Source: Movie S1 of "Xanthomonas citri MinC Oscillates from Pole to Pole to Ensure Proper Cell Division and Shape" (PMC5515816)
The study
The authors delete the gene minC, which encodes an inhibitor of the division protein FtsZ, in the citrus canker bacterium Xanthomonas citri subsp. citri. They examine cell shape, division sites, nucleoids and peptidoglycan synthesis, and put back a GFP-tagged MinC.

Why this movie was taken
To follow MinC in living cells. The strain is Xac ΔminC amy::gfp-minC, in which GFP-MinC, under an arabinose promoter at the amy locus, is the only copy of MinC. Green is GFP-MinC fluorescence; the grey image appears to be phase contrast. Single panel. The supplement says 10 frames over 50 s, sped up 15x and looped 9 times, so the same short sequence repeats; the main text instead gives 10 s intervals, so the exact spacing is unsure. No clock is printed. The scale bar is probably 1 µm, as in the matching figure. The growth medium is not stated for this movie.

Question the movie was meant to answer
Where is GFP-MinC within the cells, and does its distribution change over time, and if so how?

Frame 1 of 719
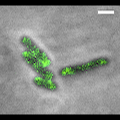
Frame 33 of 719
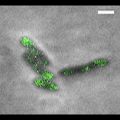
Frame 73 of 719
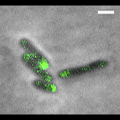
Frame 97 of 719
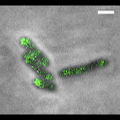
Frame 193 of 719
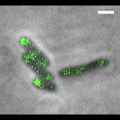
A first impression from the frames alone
Short-lived GFP-MinC focus near midcell, at a slight kink in the rod, with MinC also in both halves. Frames: a compact focus appears by frame 14 at roughly 0.55 of the cell length, persists at 21 and 28 and is only a trace at 33. It sits close to a slight bend or kink in the cell outline. Both halves carry MinC at the same time, so the rod briefly shows three zones. The focus seems to tilt differently across the cell at frames 14 and 21, near the resolution limit. Established: in E. coli, MinC with MinD can be recruited to the FtsZ ring, and long cells can form MinD zones beside midcell. Inference: this may be brief MinC binding at a division site, or a passing Min zone. A fixed site mark is unlikely because the focus vanishes, but repeated brief visits are possible. No other cell shows an equally distinct focus.

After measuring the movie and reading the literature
Division inhibitor briefly gathers near mid-cell
In one long citrus-canker cell, filmed for a single pass, the division-blocking protein MinC, which swings between the cell ends, also gathered for about four images in a tiny spot near the middle, where the cell may be preparing to divide.

The deciding tests could not be run: there is no FtsZ or membrane label, no MinC mutant and no second cycle. What follows is one event in one cell.

MinC blocks FtsZ, and the Min oscillation is understood to keep it away from midcell on average. The first reader saw GFP-MinC form a short-lived spot near midcell in the isolated rod. The spot is there. The movie contains ten images run forward and backward, so the loops add nothing. In 4 of these 10 images the brightest interior point stays at 0.55-0.57 of cell length, about twice the next peak or more, 3.5 to 8.7 SD above its flanks and about 0.3 µm wide. Scanning every four-image window, shuffled profiles match it with p = 0.009; averaged over all ten images p is 0.15, so it is transient, not a standing mark. Fig. 3 shows the same spot at 10 to 40 s. Both ends carry MinC meanwhile. Weak excesses also exist in images 0 and 9. The reported tilt is beyond the resolution.

The place is suggestive. The phase image has a pale, slightly bent point at 0.53-0.56 in all ten images, also without the spot. The spot starts 2 px to one side and then reaches it; registration is good to about 1 px. The rod is about 3 µm or longer, against a median near 2.1 µm for this strain in Xam1. A division site is the simplest reading, at about 0.6, but it is inference and narrowing is slight.

The spot appears while the left part drains; its zone falls from 26% to 4% of rod signal as the right end peaks. On the way back no spot forms: a broad zone fills the left half up to about the same point. Signal swings between the halves, which suggests exchange, though overall green also declines.

Two known mechanisms fit about equally. E. coli cells above about 3 µm form MinD zones beside the midline (PMC4446092, a check, describing Juarez and Margolin, which I could not open). Alternatively FtsZ recruits MinC through its C-terminal domain (PMC11938149). The movie cannot separate them.

The paper prints the spot in Fig. 3, while the passages read discuss only polar gradients and pole-to-pole movement. One of many supplementary line scans peaks at about 57%.

The observation is confirmed for one cell, its cause is unknown, and it is at most a new case of a known kind. Co-imaging with ZapA or FtsZ over several cycles would test it.

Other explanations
1) Min midcell zone ('midcell pausing/antinode') with no FtsZ binding: about 0.3, at the same site, so counted inside the 0.6. For: in E. coli with partly labelled MinD it begins at about 3 µm and favours one side; the focus begins slightly to one side of the gap. Against: the focus is narrow, unlike the broad zone of images 6-7. Untested: needs a MinC mutant unable to bind FtsZ.
2) Passing Min wave or crowding at no special place: about 0.2. For: one event, all-ten-image test p = 0.15. Against: the peak stays within about 1.5 px for four images.
3) Speckle, sharpening or compression: below 0.05. Against: window-scanned p = 0.009 and the same spot in the Fig. 3 panels at 10-40 s.
4) Optical effect of the gap or an out-of-focus bend: about 0.05. Against: the gap stays in images 5-9 while the focus is gone.
5) Inert GFP-MinC aggregate: about 0.05. Against: it fades while other zones move; a drifting particle is not excluded.
6) Two abutting cells with a new-pole zone: about 0.1. For: overall green falls during the pass, so exchange is not proved. Against: right share swings 0.34, 0.64, 0.12; one continuous outline.

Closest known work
Nearest paper opened: PMC4446092, which models and describes Juarez and Margolin's E. coli data: MinD zones next to the midline above about 3 µm and during division. Same kind of event; differs in protein (MinD), species, and a zone beside midcell. What is left as new: one example with MinC in X. citri, compact and close to a pale gap, without a mechanism. PMC5515816 (source, opened): prints the same images, does not discuss the focus in the passages read. PMC2916429 (Juarez and Margolin 2010; tried, not in the open collection): known only through PMC4446092 and PMC11613459. PMC11613459 (passages): E. coli MinD is lowest near midcell, more so in longer cells; the opposite on average. PMC11938149 (passages): recruitment of MinC to FtsZ by its C-domain and a citation on septal localization of MinC(C)/MinD; mechanism, not this observation. PMC8092234 (passages): B. subtilis Min proteins move to active septa; no pole-to-pole oscillation. PMC3856364 (passages): review, nothing on a discrete focus in the passages.

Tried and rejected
Recurrence over cycles: rejected, the nine loops are forward-backward copies. A site occupied throughout the pass: not supported, p = 0.15 over all ten images. Tilt change: within resolution. Speckle: rejected by window-scanned p = 0.009 and Fig. 3. Misregistration of green and phase as the sole cause of the overlap: offset about 1 px, so an exact overlap is not claimed. Comparison cell (1): the short bottom cell swings between its ends with no comparably narrow, bright focus held at one central place; it is small and near a neighbour's signal. Upper cluster cells overlap too much to score. Fig. 3 was inspected by eye only; figure files are not in the sandbox.

